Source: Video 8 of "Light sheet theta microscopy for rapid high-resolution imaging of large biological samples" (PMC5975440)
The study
The authors build a light sheet microscope (LSTM) that lights the sample obliquely, from the same side as the detection objective, and test it on large cleared or expanded tissues and on a live, moving animal.

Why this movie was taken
It is part of the live-imaging test. An adult, freely moving Hydra expressing the calcium sensor GCaMP6s (shown in grey, brighter when calcium rises) was filmed with a 10×/0.6NA objective. Each volume has 17 z-planes, about 1.2 × 1.2 × 0.136 mm. Left, top and bottom: maximum intensity projections of the two halves of the volume. Coloured circles mark representative neurons, three per half, tracked by hand. Right: their calcium traces in matching colours, empty in the first frame. The printed clock runs from 0 to 527.35 s, about 2.65 s per frame if evenly spaced. No scale bar is visible in the first or last frame.

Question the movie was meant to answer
How does the calcium signal of each marked neuron change over time, and how does it relate to the animal's movements and to the other marked cells?

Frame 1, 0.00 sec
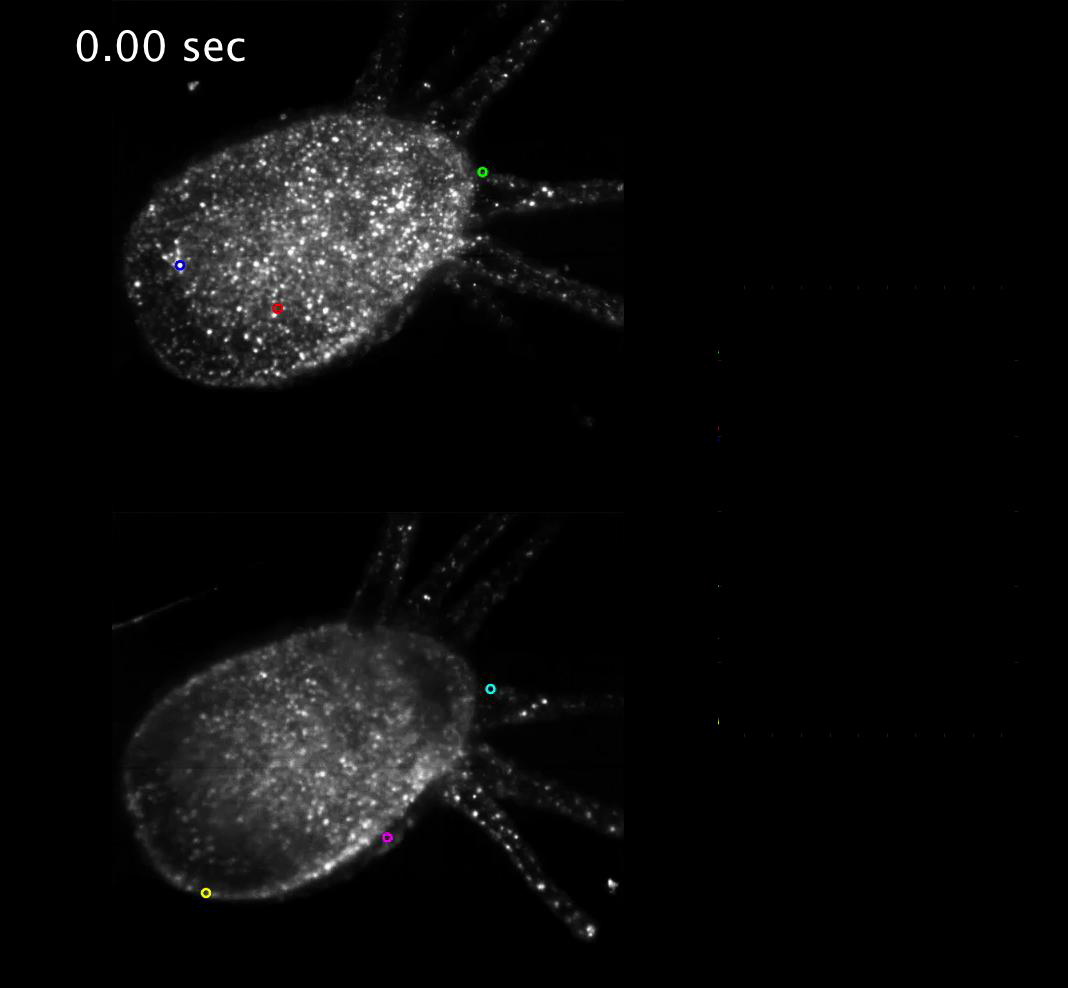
This Hydra polyp is a hollow tube of two epithelial layers, ectoderm and endoderm, whose muscle processes shorten or narrow the body. A diffuse nerve net, with no brain, runs through both layers. Earlier whole-animal imaging in Hydra found separate circuits: ectodermal contraction-burst neurons fire together as the body shortens longitudinally, a second ectodermal circuit, rhythmic potential 1, is linked to elongation, and rhythmic potential 2 lies in the endoderm (PMC7452734, PMC10942621).

GCaMP6s brightens as calcium rises in active neurons. At about 2.65 s per volume, and with this slow sensor, the recording should report bursts and slower activity rather than single spikes. The marked cells sample mid-body, body margin, the end away from the tentacles and one tentacle's base, where two markers lie almost over each other, one in each half-volume. They test whether distant neurons rise together and whether this accompanies movement.

The body is now a short, stout ovoid with tentacles extended, probably partly contracted, although foreshortening could contribute. Labelled cells stud the column and line the tentacles; the second half-volume cuts the body wall as a thin rim. The marked cell toward the aboral end is bright, while those at the tentacle base are dim. One frame cannot separate high calcium from strong reporter expression, and the traces are still empty, so synchrony remains untested.

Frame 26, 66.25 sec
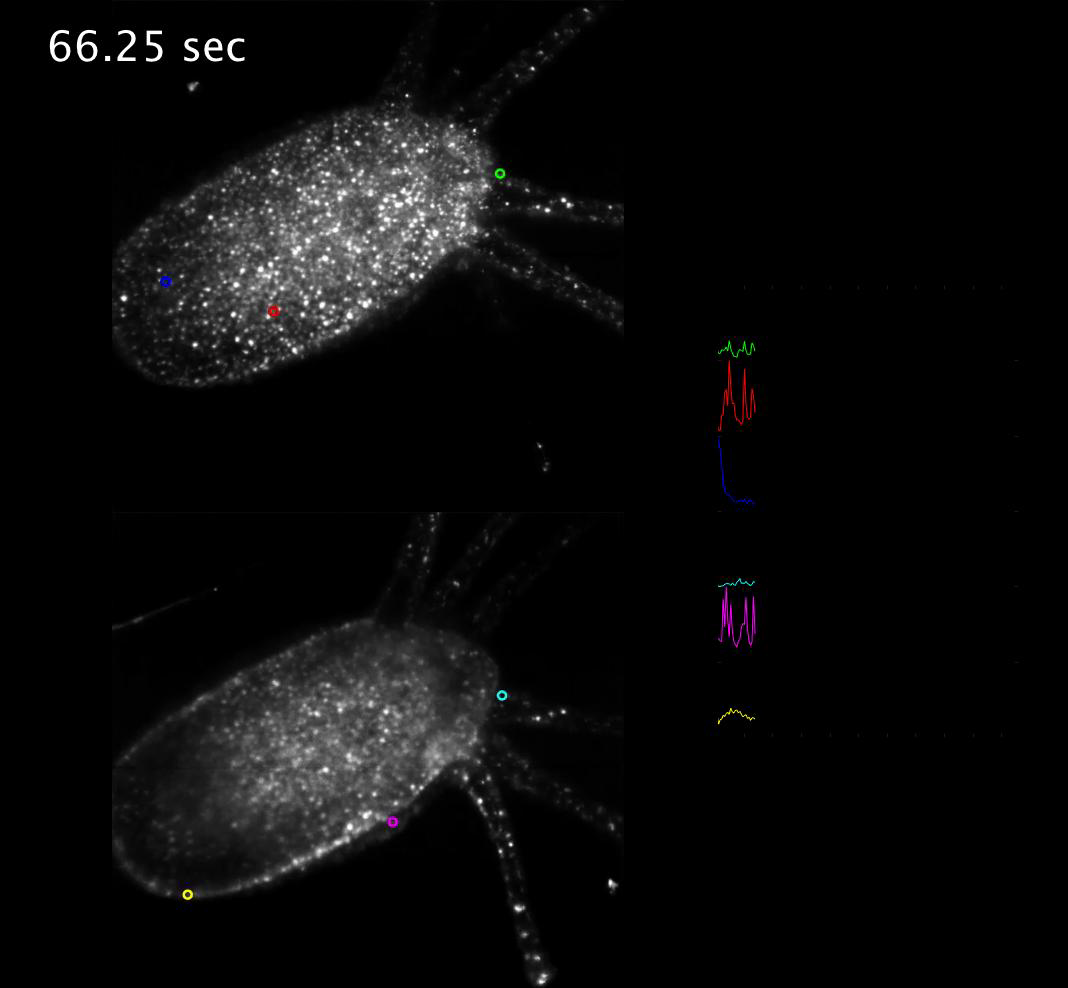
The polyp is lengthening and narrowing, which supports the earlier reading that it began partly contracted. Most of the change comes in about the first 30 s, after which it slows. The aboral end has passed out of view, so the full extension cannot be measured.

During this, the marked neurons split into different patterns. The aboral cell and a small cluster beside it dim together within about 10 s and stay low, suggesting that a local active group fell quiet rather than that one cell was mistracked. The mid-body cell instead peaks near 20, 48 and 62 s; small rises at one tentacle base match these, and the margin cell nearer the tentacles matches the later two after an early burst of its own. The aboral margin cell shows only a slow hump.

Shared peaks without shortening fit a network active during elongation, such as the rhythmic-potential neurons, but this is a guess; tissue shifting through focus could contribute.

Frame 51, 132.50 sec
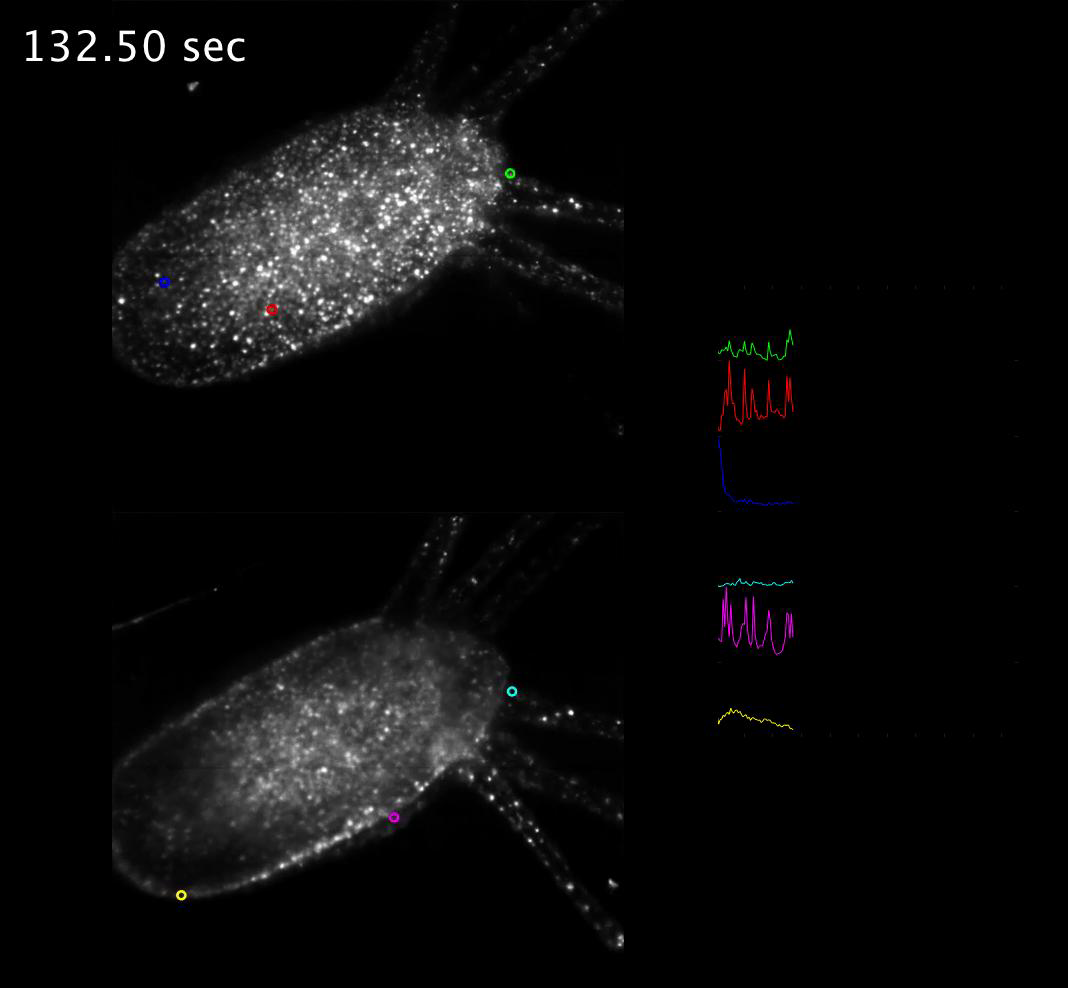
The three marked cells that peaked together before keep doing so: the mid-body cell, the margin cell nearer the tentacles and one tentacle-base cell share a rise near 90 s, then a close pair or broader rise near 122–128 s. The tentacle-base cell reaches its highest value so far in this last event. Repeated timing across hundreds of micrometres strengthens the case for a common network. Focus drift or a global brightness change is a weaker explanation, because the other tentacle-base cell stays nearly flat and the two aboral cells remain low or decline smoothly.

The column lengthens only slightly, and no clear shortening accompanies the events. This still fits a non-contractile network better than contraction-burst neurons, but cannot identify it.

One tentacle swings toward its neighbours, mostly before about 100 s. Because it moves continuously through the 90 s peak while the column barely changes, local tentacle muscle probably drives it. The aboral margin cell's slow decline could reflect falling calcium, bleaching or focus.

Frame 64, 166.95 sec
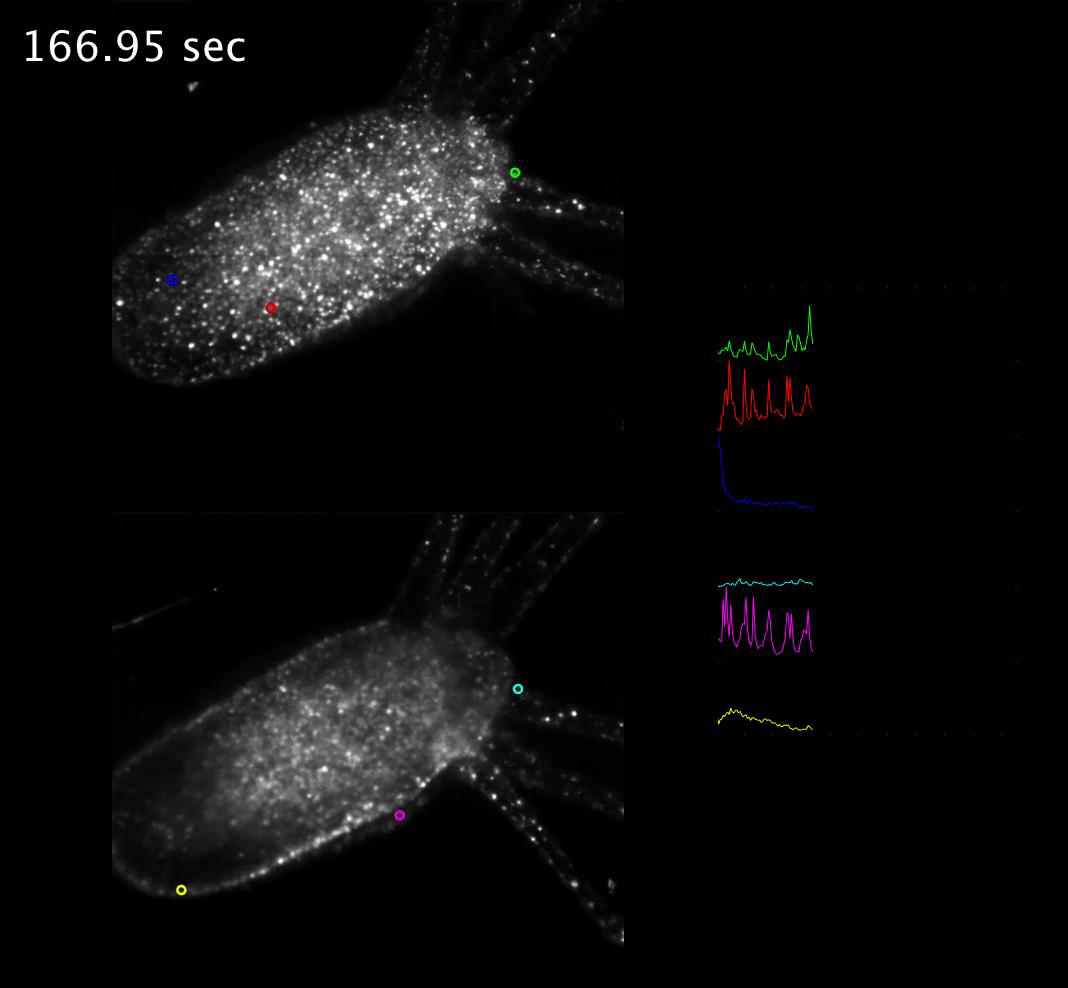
The mid-body cell, the tentacle-base cell and the margin cell nearer the tentacles rise together again near 158–161 s, so the shared network is still active. It has now fired roughly every 30 s since the 62 s peak. This slow rhythm fits the guess of a rhythmic-potential network, but does not identify it. The mid-body rise is broad and the margin cell climbs in steps, so sampling this slow cannot show which cell leads.

The tentacle-base cell also rises near 141 s, while the other two stay low, and in that same volume its own tentacle swings sharply and then settles over the next few volumes. It may therefore receive input linked to local tentacle movement, although the swing could carry the cell into better focus. At 161 s it reaches its highest level, visibly flashing and then dimming within about 5 s.

The column barely lengthens and does not contract. Several tentacles shift between about 148 and 162 s, overlapping the shared event, but one overlap cannot show cause.

The aboral cells stay low; the marker on the dim one shifts while its bright neighbours hold still, making its tracking less certain.

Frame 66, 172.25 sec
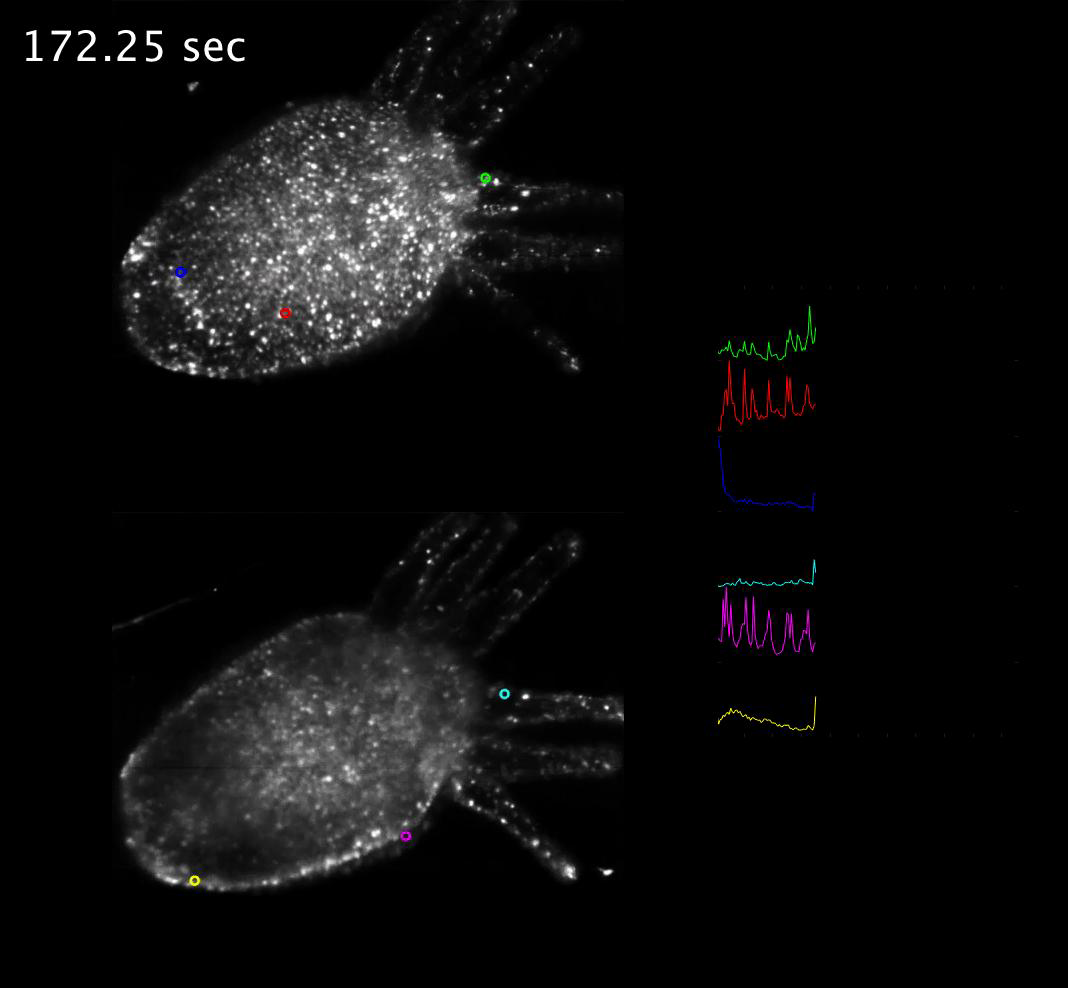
The polyp begins its first clear contraction, and a different set of neurons from the 30 s rhythm is recruited. By 169.6 s a band of cells around the aboral end flashes brightly while tentacles start to shorten. By 172.25 s the column is shorter and wider and its aboral end is back in view, while the flash has partly faded. Packing of cells should brighten further as the body shortens, so it cannot explain this; contraction-burst neurons driving ectodermal longitudinal muscle probably do. In other Hydra, peduncle neurons near the foot fire first when a contraction burst starts (PMC8144215).

The long-quiet tentacle-base cell jumps at 169.6 s, and the aboral cell rises slightly; the aboral margin cell follows at 172.25 s. That lag is uncertain: its marker sat off the flashing rim, and its half-volume was probably scanned earlier, since at 169.6 s the lower tentacle is still long there but already retracted in the other half. The mid-body cell stays near baseline, supporting a separate, non-contractile network. The first half-volume's tentacle-base cell also rises, so it may receive both inputs, or motion may blur its reading.

The initial aboral dimming now looks more like recovery from an earlier contraction.

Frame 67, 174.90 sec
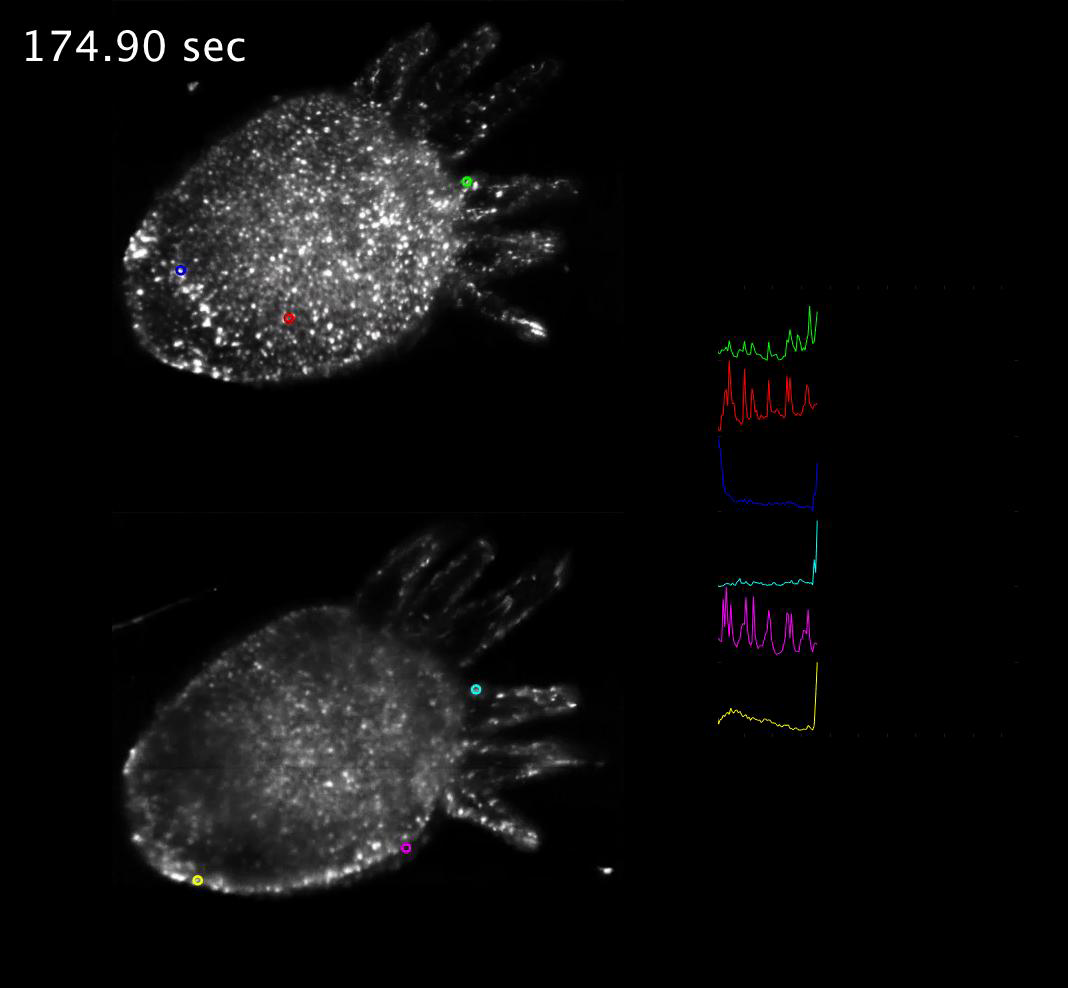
The contraction deepens as the contraction-associated neurons fire again, so this is probably a burst of repeated pulses. The cells around the aboral end, which had partly faded, brighten once more, and the quiet tentacle-base cell shows a rise, a dip, then a much larger jump. In other Hydra recordings, contraction-burst neurons fire such pulse trains; here, 2.65 s sampling could miss or merge pulses.

That tentacle-base cell and the aboral margin cell reach their highest values so far, and the aboral cell recovers over half its starting level. The other tentacle-base cell climbs too, while the mid-body cell and the margin cell nearer the tentacles barely change. This selectivity spans the animal's length and argues against a general brightening from compression.

The column shortens slightly and broadens, but the tentacles retract much more, one by about a third, suggesting that their longitudinal muscle is recruited too. Their brighter tips could partly reflect crowded cells, and rapid motion makes the tentacle-base readings less certain.

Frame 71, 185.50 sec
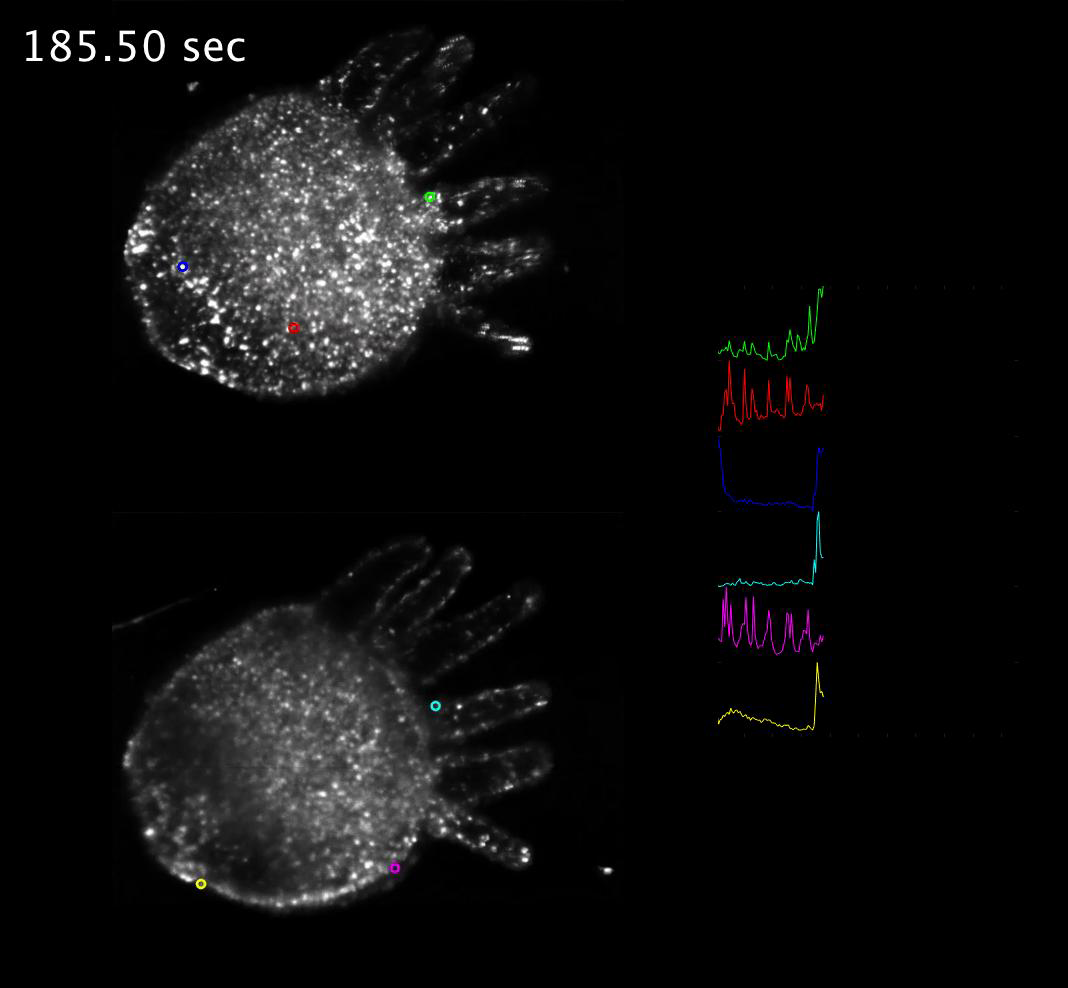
The contraction continues but slows, and the column shortens toward its aboral end, which barely moves, rounding almost into a ball. The oral end moves a little less with each volume, so this looks like late shortening. Many aboral cells are still bright, so continued contraction-burst firing probably sustains it, although slow calcium clearance could also keep them bright.

The contraction-associated cells no longer behave alike. The aboral margin cell has fallen to about half its peak, and the once-quiet tentacle-base cell peaks near 177–180 s before dropping by nearly half, though its marker now lies off clearly labelled tissue. The aboral cell instead climbs nearly to its starting level and holds there, with its neighbours bright. That strengthens the view that the movie opened after a contraction. The other tentacle-base cell reaches a new high and holds it, so it probably receives contraction-linked input as well as joining the rhythm.

The mid-body cell and the margin cell nearer the tentacles show only small rises. The tentacles mostly dim and stop retracting, carried back with the column, so their muscle probably relaxes first.

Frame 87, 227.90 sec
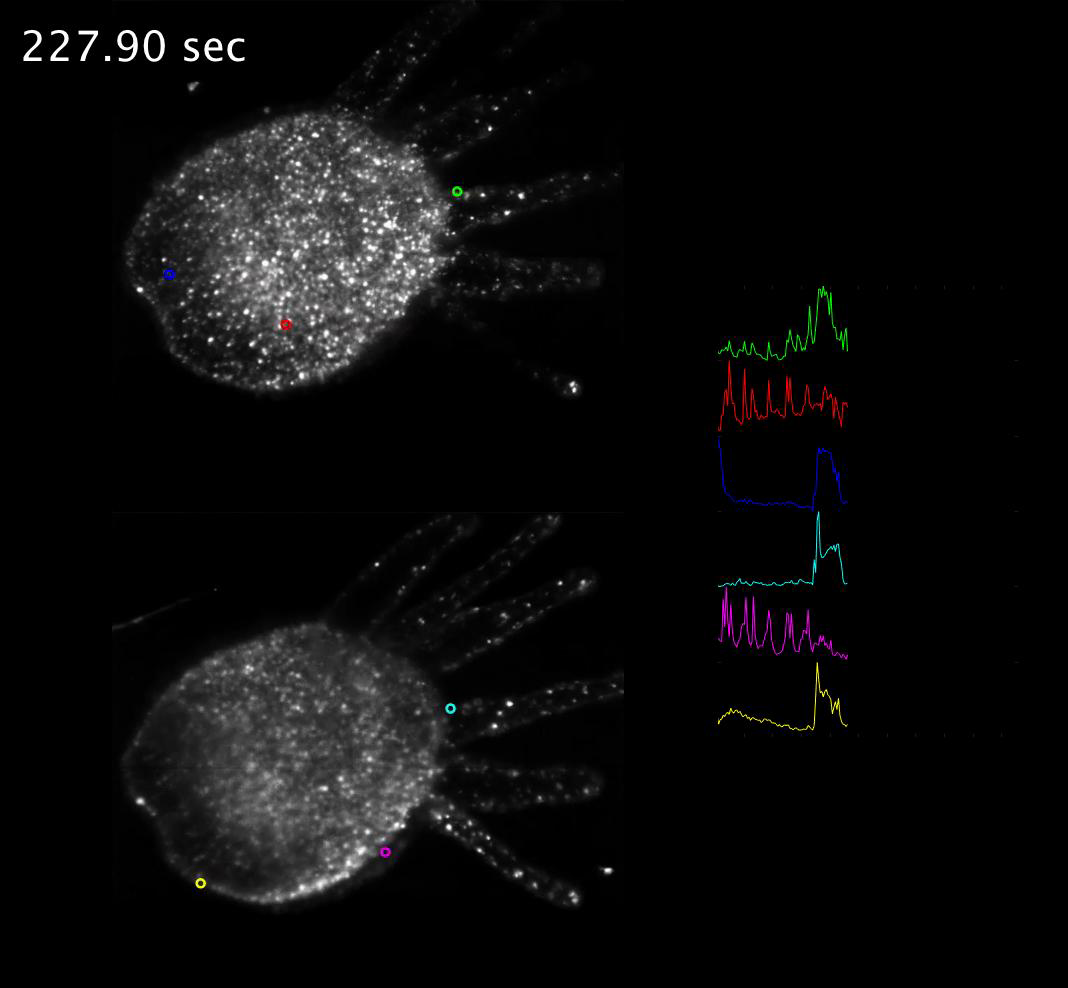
The polyp holds its contraction, then begins to relax as the contraction-associated cells fall quiet. The aboral cell and its bright neighbours stay high until about 200–207 s, largely dim by about 215 s and are near baseline by 220 s. The column is still round as they dim, so looser cell packing cannot explain it. It lengthens and narrows clearly only afterwards, by 228 s. The same sequence opened the movie, supporting recovery from an earlier contraction. Continued firing therefore probably helps hold the contraction, although slow calcium clearance could also prolong the signal.

The once-quiet tentacle-base cell makes a second, lower hump before falling near 215–220 s, but its uncertain tracking weakens that detail. The aboral margin cell declines with a late brief peak. Tentacles extend from about 207 s, before the column, consistent with their muscle relaxing first.

The mid-body cell shows modest peaks, but the margin cell nearer the tentacles sinks, so the shared 30 s rhythm has not clearly resumed.

